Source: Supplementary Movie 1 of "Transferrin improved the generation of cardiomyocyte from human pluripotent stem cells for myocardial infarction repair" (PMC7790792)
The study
The authors grow human pluripotent stem cells as a monolayer and direct them towards cardiomyocytes in a simple, chemically defined medium: RPMI 1640 with recombinant human albumin, ascorbic acid 2-phosphate and human transferrin. A GSK3 inhibitor (CHIR99021, days 0-2) and then a Wnt inhibitor (IWP2, days 2-4) are added. They test what transferrin does in this protocol.

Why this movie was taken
It is part of the basic description of the protocol and shows a living culture on about day 8 of differentiation. The match to Movie 1 is inferred from file order and the image type; the file's caption gives no details. The line is probably the human CD34-iPSC line used in the matching figure, but this is not stated for the movie. Single panel, greyscale transmitted light, with no evident fluorescent marker. 186 frames, about 0.1 s apart; the printed clock runs from 0 to 18.18 s. Scale bar 500 µm.

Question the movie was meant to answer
Does the culture show any spontaneous movement at this stage, and if so, where and in what pattern over time?

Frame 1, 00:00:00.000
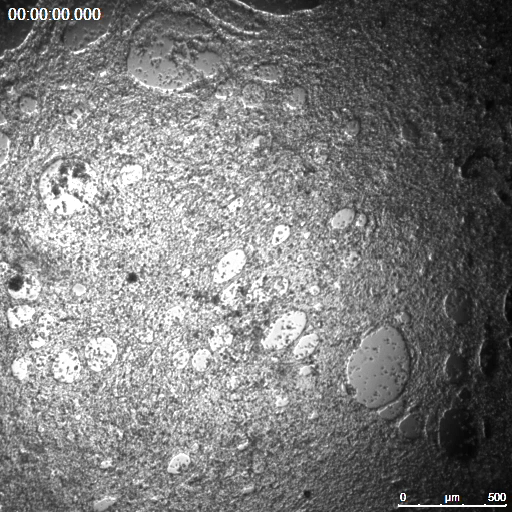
By about day 8 these pluripotent stem cells have passed through both Wnt steps: in this kind of protocol, GSK3 inhibition stabilises β-catenin and drives cells into mesoderm, and IWP2 then blocks Wnt secretion so that mesoderm can turn cardiac. Transferrin delivers iron through its receptor, and the study asks what that contributes.

From other work, young cardiomyocytes fire spontaneously through membrane pacemaker currents and rhythmic calcium release from the sarcoplasmic reticulum. Calcium activates actin-myosin in immature sarcomeres, and gap junctions pass the depolarisation on, so coupled cells shorten together and tug on any passive neighbours. The movie tests whether this sheet has reached that stage, and whether movement is local or shared.

At time zero the cells form a dense, nearly continuous layer, packed too tightly to make out individual borders. It is interrupted by rounded or oval cell-free gaps up to about 400 µm across, whose smooth, curved rims suggest a cohesive sheet under tension, probably after some cell loss or retraction. Dark specks and clumps within them are probably dead cells or debris. Contrast comes from cell thickness and refraction, so it cannot identify cardiomyocytes, and one still cannot show beating; the gap rims and dark clumps will serve as natural strain markers.

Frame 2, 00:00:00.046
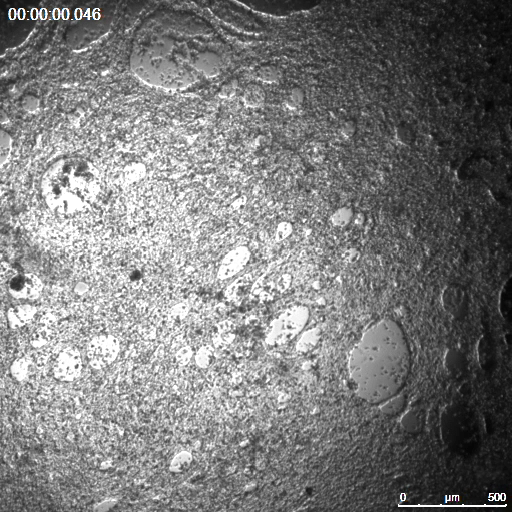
The right half of the sheet is shortening: within 46 ms, cells around the central and right-of-centre region are pulled inward together. Gaps on the left move right, those on the upper right move left, and the large oval gap below moves upward, by about 10-30 µm. Since these paths converge, stage drift cannot explain them, and a focus change would not act on one part of the field only. Right of centre the tissue loses up to about 9% of its area; the large oval gap just below hardly changes length.

Such speed rules out migration or growth and fits a muscle twitch: probably calcium-triggered actin-myosin shortening in many cardiomyocytes, synchronised through gap junctions. The whole field shifts, but strain travels through a cohesive sheet. Cells on the left move without shortening, and those at the lower left are stretched by about 4%, so they are being dragged or are still re-lengthening from an earlier contraction. Elastic recoil after contraction elsewhere remains possible on the right. One interval shows neither rhythm nor the pacemaker site; return of the gaps to their starting positions would establish a beat.

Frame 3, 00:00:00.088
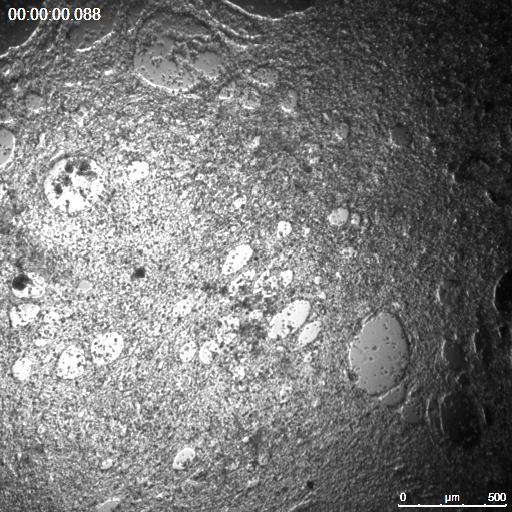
The sheet is still in its shortening phase, and the shortening is local. In these 42 ms, gaps on the left move about 20 µm right, those on the right 20-30 µm left, and the large oval gap up to 40 µm upward, at least as fast as before, so cells converge on a point slightly above the centre. The tissue itself loses about 7-8% of its area in the centre and to the right of it. On the left it keeps its area, at the lower left it is still being stretched, and the far upper right is already lengthening slightly.

Most of the field is therefore being carried by cells in its centre and right. The central gaps travel less than the oval gap but shorten by roughly 10% along their long axes, so the surrounding tissue is itself contracting. That favours active cardiomyocyte shortening there and weakens passive recoil. Calcium is probably still high and cross-bridges still cycling.

In other human iPSC-derived heart tissue, spontaneous waves ran at about 6 cm/s (PMC7070090), which would cross this field within about one frame. The uneven pattern here suggests either slower spread or a sheet only partly active; the convergence point marks the mechanical centre, not necessarily the pacemaker.

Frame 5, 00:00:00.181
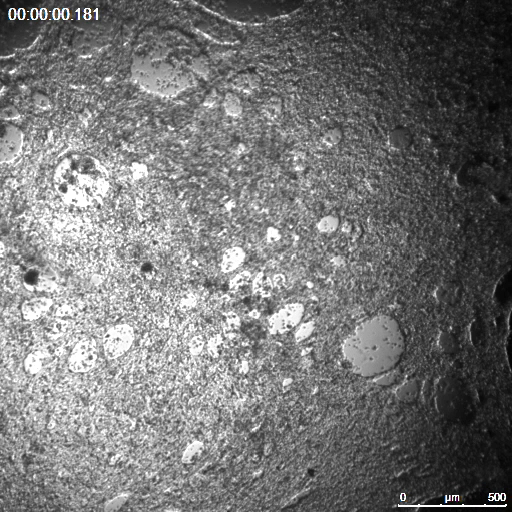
The contraction has moved on through the sheet: the tissue now shortening forms a diagonal band from the upper left to the lower right, with 9-12% of its area lost in 93 ms. The upper right, which shortened earlier, is already regaining area, by about 15%, although its cells are still being carried 60-80 µm left and down by the band. Cells at the lower left have been pulled about 55 µm up and right with little change in their own area, and those at the lower right about 85 µm upward. Convergence has thus changed from a point to a diagonal band. Re-extension on one side of this band while its other side is still unshortened fits a travelling contraction better than one simultaneous twitch.

The central gaps shorten further along the pulling axis, probably because many cardiomyocytes there share a force direction; aligned myofibrils or uneven anchorage could explain this. The large oval gap is now roughly 25% shorter and rounder, as the band reaches its surroundings. Cells at the lower right have been displaced by about 150 µm since the start, which suggests weak attachment to the dish. With 93 ms between frames, a brief peak could have been missed, and full relaxation is still unproven.

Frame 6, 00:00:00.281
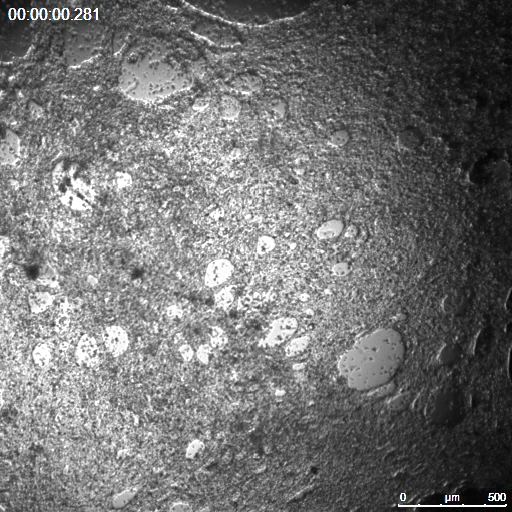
The contraction has now crossed most of the sheet: the shortening band lies along the left and lower edges, where tissue loses 10-17% of its area in 0.1 s, while the centre and the region right of it regain nearly 20%. Gaps at the upper right reverse and move 30-50 µm outward. The central gap widens again and the large oval gap lengthens from about 275 to 310 µm, as expected where surrounding cells release tension. Meanwhile the central cells are pulled 60-90 µm down and left, and cells at the far lower left still advance 20-40 µm toward them. The large gap on the left narrows along that same axis.

Since 0.088 s the band has thus travelled from the right and centre toward the lower left, at roughly 0.5 cm/s. Such an ordered sequence probably reflects activation spreading slowly from cell to cell; longer-lasting calcium and cross-bridges on the left could add to the delay, and late-contracting cells probably also stretch neighbours that have relaxed. The contraction wave need not match the electrical wave exactly. Reversal at the upper right supports a beat, but full return and rhythm remain unseen.

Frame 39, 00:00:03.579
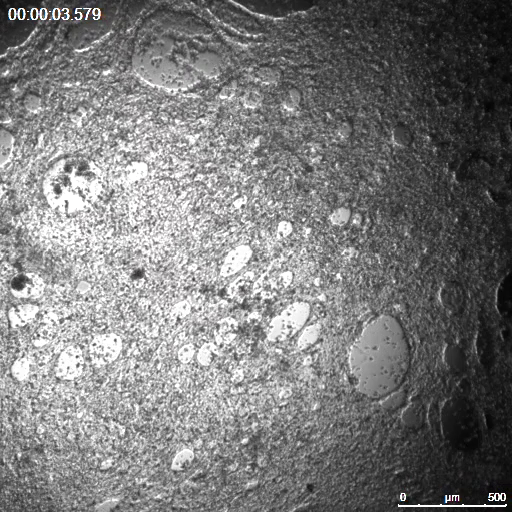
The sheet is beating rhythmically: its cells contract, re-extend and have begun to contract again, a cycle of roughly 0.5 s, or about 120 beats per minute. This settles the earlier doubt about relaxation, since gaps squeezed at the last note are open again, the clump-filled one on the left widening from about 190 to 270 µm. In the last 0.1 s the tissue right of centre has already lost nearly 20% of its area and the large oval gap is rising, while the lower left is still lengthening. Locally, shortening and re-extension each take roughly 0.15-0.2 s and a short rest follows; because regions take turns, the whole sheet never stops moving. The tissue at 3.281 s nearly matches 0.281 s, consistent with six regular beats and no visible tearing or lasting creep.

Gaps trace loops rather than retracing their inward path, as expected when a contraction sweeps past them, and again the right leads and the lower left lags. The stagger is therefore built into the sheet, most simply through a fixed conduction route.

Relaxation probably combines calcium removal by SERCA and sodium-calcium exchange with elastic recoil, while pacemaker currents and spontaneous calcium release bring on the next beat. That beat starts at the upper right, so the pacemaker probably lies there or beyond the field's edge.

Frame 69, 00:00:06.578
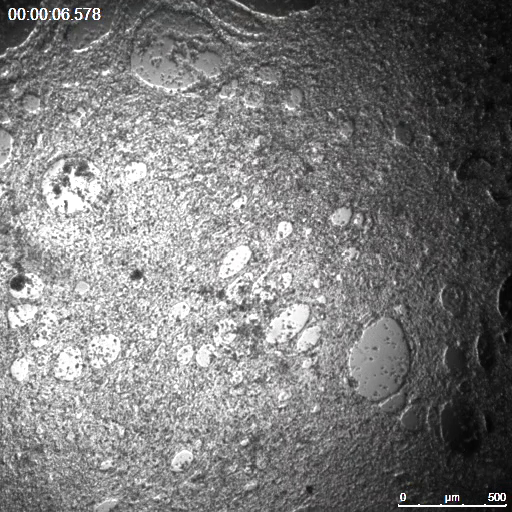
The sheet keeps the same beat, with no visible drift in rhythm or reach. Three seconds on, about six cycles later, the gaps return to within roughly 5-15 µm of their earlier positions, a residual that fits a few tens of milliseconds' phase difference at most. A stable pacemaker, with calcium and ATP supply keeping pace, would explain this; the two matching states make marked fatigue, tearing or creep unlikely.

The latest beat repeats the stagger. The large oval gap on the right is shortest near peak contraction and already lengthening when the clump-filled gap on the left is still at its narrowest, about 190-200 µm, before reopening to 270 µm. The lag is about 0.1 s. These gaps lie 1.6 mm apart but nearly side by side along the contraction front, with only about 0.4 mm between them in its direction of travel, so the lag implies about 0.5 cm/s, in line with the travelling band. That is slow: in rings of human iPSC-derived heart tissue, spontaneous waves ran at about 6 cm/s and circulating ones at about 2 cm/s (PMC7070090). Weak coupling between immature cardiomyocytes could explain it. Slower relaxation on the left could mimic part of this lag, and only calcium or voltage imaging would separate the two.

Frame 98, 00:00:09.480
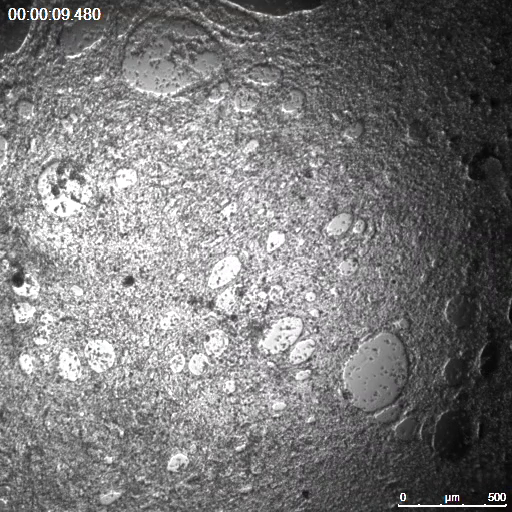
The sheet keeps beating at about 120 per minute, with no visible change in rhythm or reach. At 9.082 s its gaps lie almost exactly where they did at 6.578 s, so five cycles of about 0.50 s fit that interval. A stable pacemaker probably still sets the rate. The offsets of up to roughly 70 µm at 9.480 s come from beat phase: the tissue is late in re-extension and nearly matches its state half a second before.

The latest beat sharpens the question of the stagger. By 9.178 s the large oval gap has already shortened, yet the clump-filled gap on the left is still fully open at about 270 µm; it narrows to about 200 µm by 9.382 s, as the oval gap reopens. Slower relaxation alone, which I had left open, would not delay the onset. Later activation now looks likelier, although early contraction on the right could stretch the left and mask its start.

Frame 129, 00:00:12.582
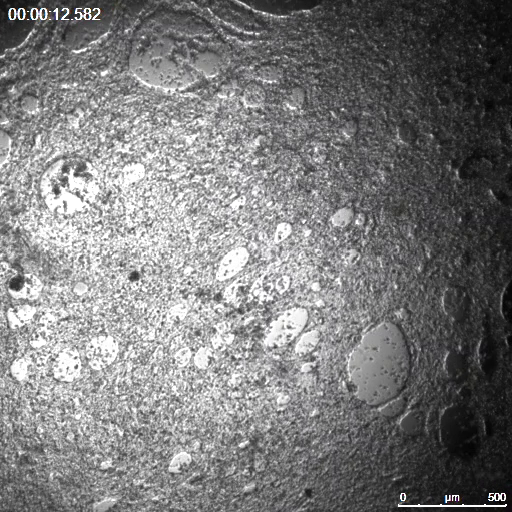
The sheet holds its beat: it is at the same point in the cycle at 12.082 and 12.582 s, with the left re-extended and the upper right just beginning to shorten, and its state at 12.478 s nearly matches 9.480 s, as six cycles of 0.50 s would predict. Pacemaking, calcium cycling and ATP supply are probably in a steady state, with no visible fatigue or remodelling.

The latest beat shows how the left side joins in. By 12.181 s, tissue around the clump-filled gap has been carried about 40 µm toward the centre, yet the gap stays about 270 µm wide, so early contraction elsewhere is probably dragging it. By 12.282 s, while the large oval gap is at its shortest, the gap stops advancing but cells at the far left keep moving in; it has narrowed to about 220 µm and reaches about 190 µm by 12.380 s, as the oval gap reopens. Local shortening thus follows passive pull, which favours later activation on the left. Stretch could still delay visible shortening, or itself help trigger the beat there through mechanosensitive channels, but this is a guess.

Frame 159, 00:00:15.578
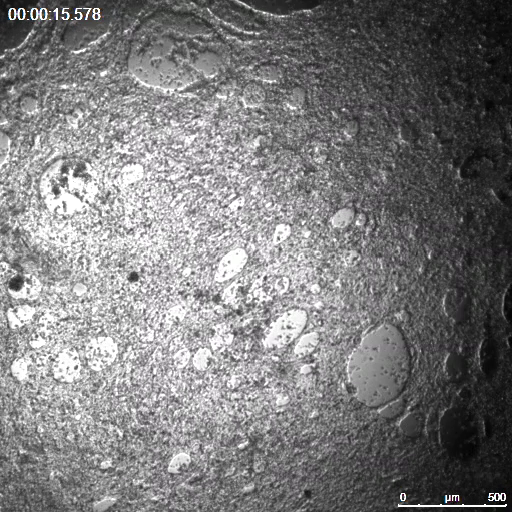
The sheet holds its beat of about 120 per minute. Six cycles on, its gaps lie within roughly 5-10 µm of their earlier positions, an offset equal to about 20 ms of re-extension. The mean period therefore stays at 0.50 s to within about 1%, probably under one dominant pacemaker, with calcium stores and ATP replenished each cycle. No lasting creep or new gap appears.

The latest beat suggests that the two sides work against each other. The clump-filled gap is about 240 µm wide at 15.277 s, when the large oval gap is near its shortest, and about 195 µm at 15.379 s as the oval gap reopens. In that last step its inner rim moves outward about 75 µm, roughly twice as far as its outer rim, and the central tissue follows. The left side thus seems to shorten actively while the right releases, probably helping to stretch the relaxing cells back out. In hearts, such asynchrony wastes work; whether it does here is unknown.

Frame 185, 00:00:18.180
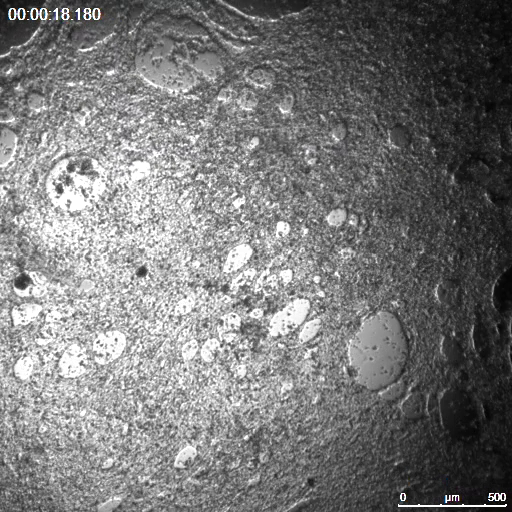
The sheet is starting another contraction as the movie ends, after about 36 beats in 18 s with no visible slowing or weakening. Its state at 18.080 s nearly matches 15.578 s, as five cycles of 0.50 s predict. In the next 0.1 s, the tissue right of centre loses about 17% of its area, cells at the upper right move 50-60 µm inward and the large oval gap rises and shortens. The clump-filled gap is carried about 40 µm inward but stays near 270 µm wide, again consistent with early pull on a left side that shortens later.

Day-8 cells therefore move spontaneously, rhythmically and across the whole field, each beat sweeping from the upper right toward the lower left at about 0.5 cm/s. The front curves outward as it goes, as from a focal source near the upper right, and nothing in the field rotates. I have favoured one dominant pacemaker, but re-entry is not excluded: at this speed a 0.50 s cycle needs a loop of only about 3 mm, which could lie outside the field. In iPSC-derived heart rings, circulating waves raised the rate from about 0.2 to 2.4 Hz (PMC7070090). Voltage or calcium mapping would distinguish these. Beating alone gives neither cardiomyocyte purity nor transferrin's effect, which needs a comparison culture.

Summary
These day-8 cells behave as a mechanically coupled, beating sheet in which contraction travels. By 0.088 s the tissue in the centre and right shortens and drags its neighbours. By 0.181 s a diagonal band is shortening, the upper right is already regaining area, and cells at the lower right have moved about 150 µm. By 0.281 s the band has reached the left and lower edges while the centre re-extends. About 36 evenly spaced beats follow, 0.50 s apart, or just under 120 per minute. Reach and rhythm stay nearly constant to 18.180 s, when another contraction is under way, so there is no visible fatigue, tearing or creep.

The probable mechanism, known from other work, is pacemaker currents and calcium release driving actin-myosin shortening, gap junctions spreading excitation, and calcium removal plus elastic recoil restoring length. None of these molecules is imaged. The left is first carried inward and shortens locally 0.1 s or more after the right, so passive drag and local contraction both shape the motion.

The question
Yes: the culture moves spontaneously, across the whole field, in a regular beat of about 120 per minute. Matching states at 12.082 and 12.582 s, and the kymograph throughout, establish the rhythm. Over time the pattern is a contraction wave: local shortening peaks first at the upper right, then in the centre, then at the left and lower edges, and last at the lower left more than 0.3 s later, at about 0.5 cm/s. The earliest region marks a likely source at or beyond the upper right, but in other iPSC-derived sheets contraction order did not always follow electrical order (PMC7511828), so the pacemaker is not proven. No external stimulus is mentioned, so "spontaneous" rests on the background. Motion alone cannot give cardiomyocyte purity, and without a comparison culture it says nothing about transferrin.

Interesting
First, the contraction wave is slow. In rings of iPSC-derived heart tissue, spontaneous waves ran at about 6 cm/s and circulating ones at about 2 cm/s (PMC7070090). Weak gap-junction coupling or a low sodium current could explain 0.5 cm/s, with stretch distorting local timing. I am confident of the order and moderately confident of the speed as a measure of conduction. Voltage or calcium mapping at 100 frames per second or more, with contraction blocked by blebbistatin, would test it.

Second, the beat is fast and strikingly regular, and some part of the sheet is always contracting. It could reflect a strong pacemaker or a re-entrant loop, which at this speed need be only about 3 mm long. The outward-curving front and the absence of rotation favour a focal source within this field, but a loop outside could feed it. The rate is certain, the cause open. Wide-field mapping would reveal a loop; a pacing burst might stop it, while ivabradine should slow an HCN-dependent pacemaker.

Third, cells converge along the same diagonal that the wave travels, and the central gaps lie elongated along much the same axis. The moving front alone could set this direction; aligned myofibrils or uneven anchorage could add to it. My confidence is low. Staining for α-actinin and vinculin, with traction force measurement, would test it.

